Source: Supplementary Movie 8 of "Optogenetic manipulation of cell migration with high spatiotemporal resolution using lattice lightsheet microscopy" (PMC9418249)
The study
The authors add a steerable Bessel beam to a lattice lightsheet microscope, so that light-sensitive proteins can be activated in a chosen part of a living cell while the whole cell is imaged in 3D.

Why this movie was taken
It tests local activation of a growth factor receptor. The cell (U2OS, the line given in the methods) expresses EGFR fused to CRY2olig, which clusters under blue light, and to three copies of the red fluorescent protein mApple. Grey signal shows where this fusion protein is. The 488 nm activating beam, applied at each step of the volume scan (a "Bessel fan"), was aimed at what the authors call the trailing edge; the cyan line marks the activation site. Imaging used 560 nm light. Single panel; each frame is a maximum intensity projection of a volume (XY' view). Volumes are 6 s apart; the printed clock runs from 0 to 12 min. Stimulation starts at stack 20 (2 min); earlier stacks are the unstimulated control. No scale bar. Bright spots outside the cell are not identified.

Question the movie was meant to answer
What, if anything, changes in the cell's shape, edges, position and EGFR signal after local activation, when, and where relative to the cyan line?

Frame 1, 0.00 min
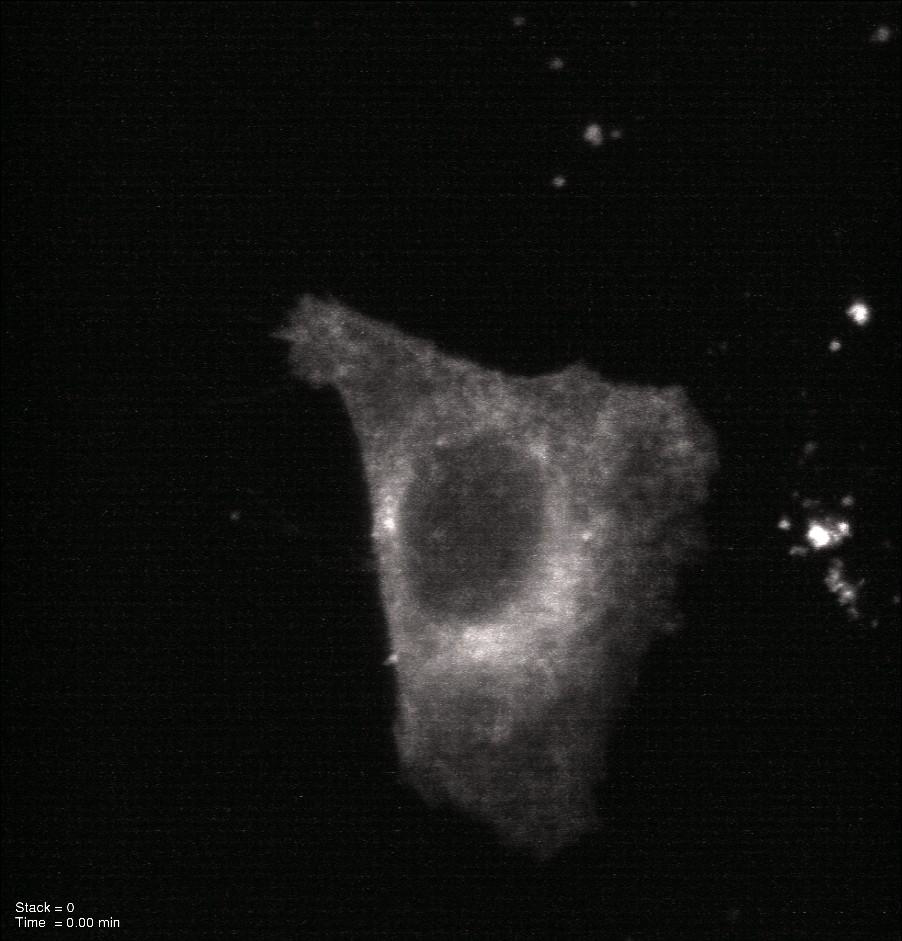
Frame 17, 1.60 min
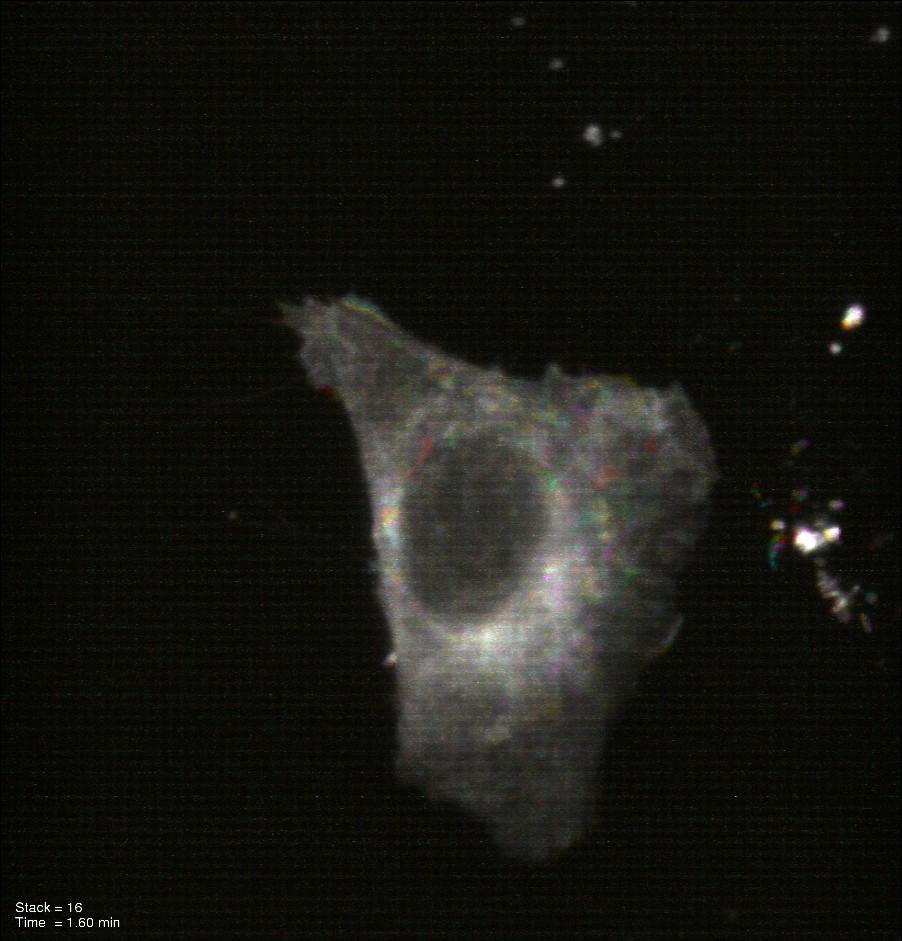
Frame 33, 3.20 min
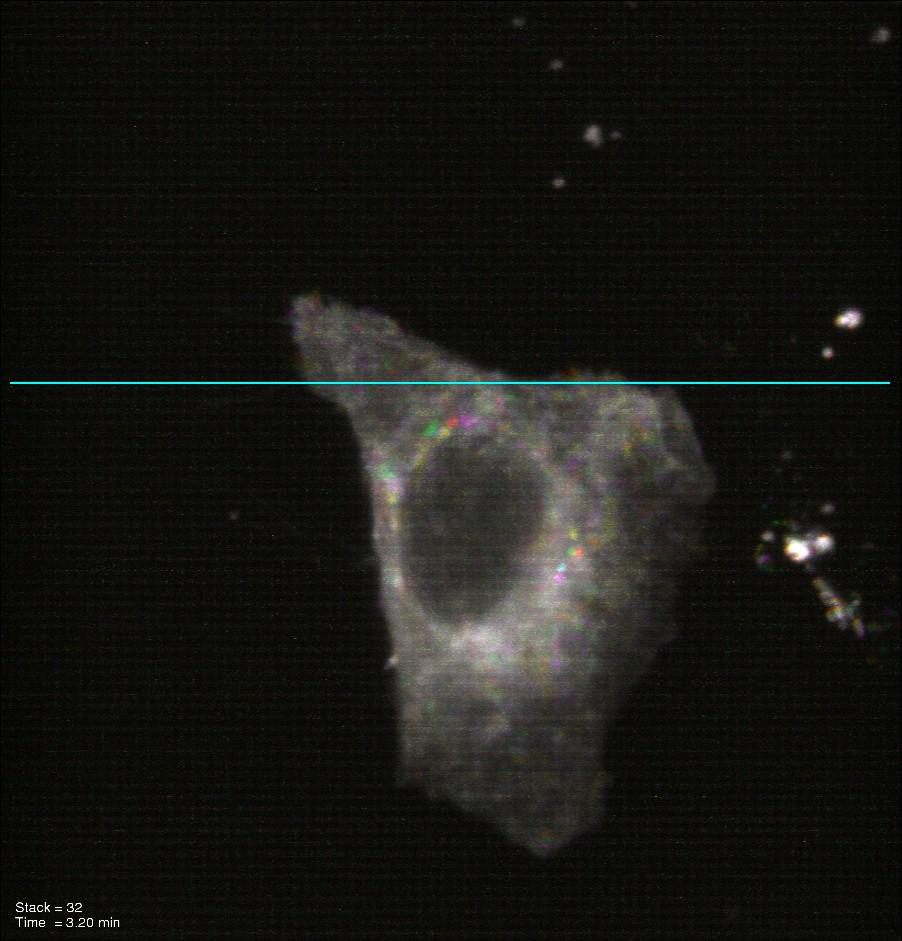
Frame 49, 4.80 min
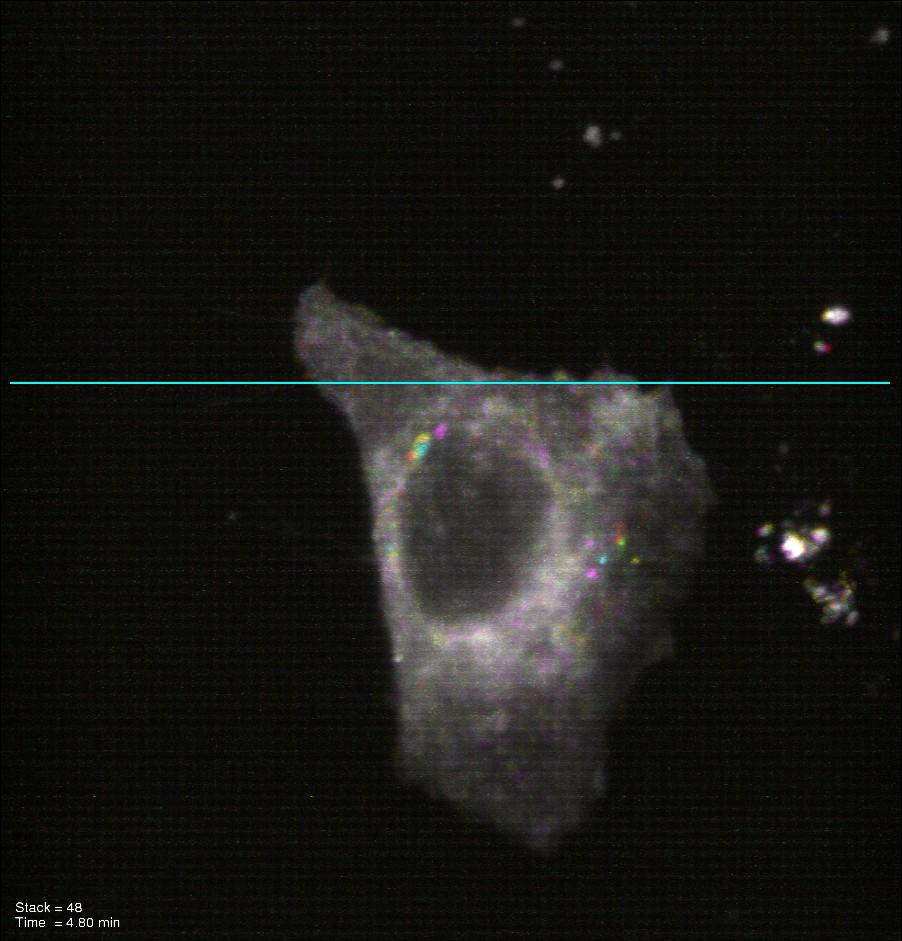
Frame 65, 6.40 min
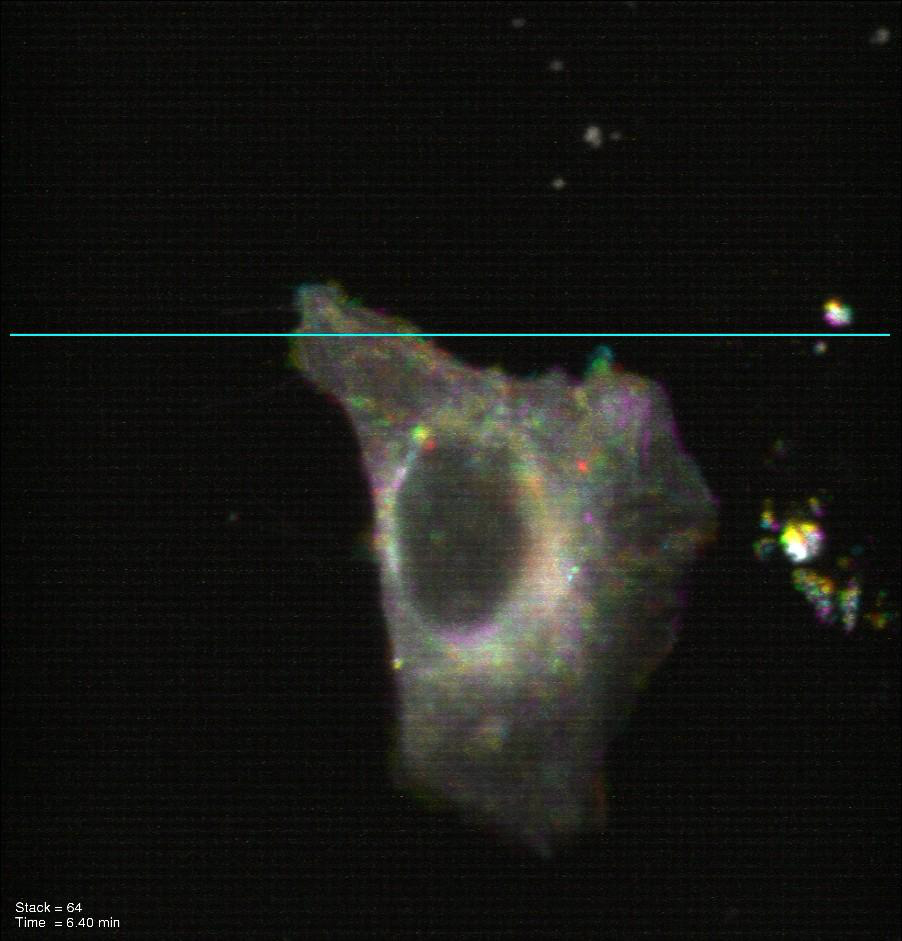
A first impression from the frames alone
Granules beside the cell drift toward the withdrawing side lamella: possible unseen neighbour and a contact confound. Frames: a flickering granule group and a separate bright granule shift gradually toward the cell over the movie. Further granules enter the field from the far side from about frame 86. The dim specks beyond the arm and the speck off the smooth side stay put, so stage drift does not explain this. The drift starts before the activation line appears. The granules also rearrange among themselves between volumes, as organelles in a living cell would. Inference: they may be lysosomes or autofluorescent vesicles in a neighbour that does not express the fusion. Established: contact with another cell can make a migrating cell collapse the facing lamella and repolarise away. The side lamella withdraws on that side and the new front forms elsewhere, so contact could contribute to a response otherwise credited to light. Floating or settling debris is still possible.

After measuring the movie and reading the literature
Bright granules approach a cell's withdrawing side
In the one cell filmed, bright specks beside it drift towards it from before the light is switched on, and they may sit in a neighbouring cell too dim to see, but no neighbour outline or contact was found, so whether touch helped turn the cell is untested.

First, what is missing. There is one cell, with no transmitted light, granule height or unlit control in what I opened. Whether a neighbour touched it cannot be settled here.

The drift itself is real. Two of two tracked granules moved towards the cell, by roughly 90 and 160 px, while four fixed specks stayed within about 3 px. It began before any activation line was drawn, when the cell edge was nearly still. Stage drift and attraction to the lit cell therefore cannot explain its start. The motion is uneven: the main group almost stops for twenty minutes after frame 61.

The movie's clock needs correcting. After stack 60 the interval is 1 min, not 6 s, as Movie 9 and the Methods show. The last volume is about 66 min after the first, not 12. Part of the apparent restlessness of the granules is coarser sampling, and the colour flicker is blending between frames.

A neighbour's vesicles are my preferred reading, by inference. The granules follow separate paths and others come in behind them. One dim, granule-bearing body is visible elsewhere in the same recording, late in Movie 9. Against this, I found no cytoplasm or outline beside the granules in question, with a test that barely detected that visible body. Debris stays possible.

The timing is mixed. The nearest approach, about 3 µm, comes around 6 to 12 min, and again at 22 min, after time zero, close to when the main side lamella starts to shrink at 8 min. The arm brightens at 3 min once the drawn line is masked, or 7 min in Movie 9, so it precedes the main withdrawal, by a modest margin. But the lamella's upper corner was already shrinking about 2 min before time zero in both movies. That counts against a simple account in which light on the arm comes first. It does not favour contact either, since granules were then still some 5 µm away. An earlier activation line crossed that region from frame 21.

The figures and passages of the source paper that I read do not discuss granules or neighbours. Collapse on touching another cell is well described; osteoblast protrusions collapse about 6 min after contact. What remains is a caution about one movie, not evidence of contact. Transmitted light or a membrane dye, raw volumes, and isolated lit and unlit cells would decide it.

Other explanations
1. Contact or near contact with an unseen neighbour causes or aids withdrawal: about 15%. For: gap shrinks 72 to 31 px, with minimum at +6 to +12 min and +22 min, near the +8 min onset of main side withdrawal; the upper corner shrinks before the arm responds. Against: at that early time the gap was still about 50 px, over 5 µm; no contact seen.
2. Withdrawal is part of the light-driven repolarisation, the authors' reading, or spontaneous: favoured jointly over contact, not separable here. For: the arm brightens about fivefold, 24 to 131 units, after the line moves onto it. Against light alone: early corner withdrawal; 1 cell, no unlit control seen.
3. Debris rather than a neighbour's vesicles: about 25%. For: compact, bright, no cytoplasm found; height unknown. Against: different paths and speeds, groups persisting for an hour, late followers.
4. Granules dragged by the retreating lamella or its fibres: about 10%. For: 5-min steps of granule centroid and edge correlate at 0.43 late on, which two slow trends can also give. Against: fastest drift came while the edge was still.
5. Stage drift: excluded. Light attracting the granules: cannot explain the start.

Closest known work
Nearest opened: PMC5482063 (passages). Osteoblast protrusions touching osteoclasts collapse on average 6 min after contact and new distal ones form; local optoPlexin light mimics this. Same: a side withdraws as another protrudes. Differs: contact visible and many cells there; light there causes retraction at the lit site, here the lit arm becomes the front. Left as new: only that a granule group of unknown origin nears this one opto-EGFR cell; no new mechanism.
PMC9418249 (source, opened): same cell; granules not discussed in the passages read.
Abstract only, not opened: PMC4761371 (review of contact inhibition of locomotion); PMC8595366 (local optogenetic receptor input reorients weakly polarised neutrophil-like cells).
Searches 26-28 and 34 returned no paper on a non-expressing neighbour confounding a local opto-EGFR test; titles and abstracts only.

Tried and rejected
My first arm-brightness onset (+2 min) was inflated by the drawn line and is replaced by a check. The +3 min tip onset in a check is dropped: the tip had already reached 278 px at frame 51, before the line moved, and Movie 9 gives +8 min. Arm area in Movie 8 left its range at frame 58, before the line moved onto the arm; Movie 9 gives +6 min. My first claim that light clearly leads all side withdrawal is withdrawn.
Neighbour outline by averaging and contrast stretch: none at right. Annulus test: insensitive. Striped haze beside the cell: on both sides, probably optical, not used. The 'upper_small' track jumped and was dropped. Stage drift and colour flicker as biology: rejected. Movies 6 and 7 gave no usable control.

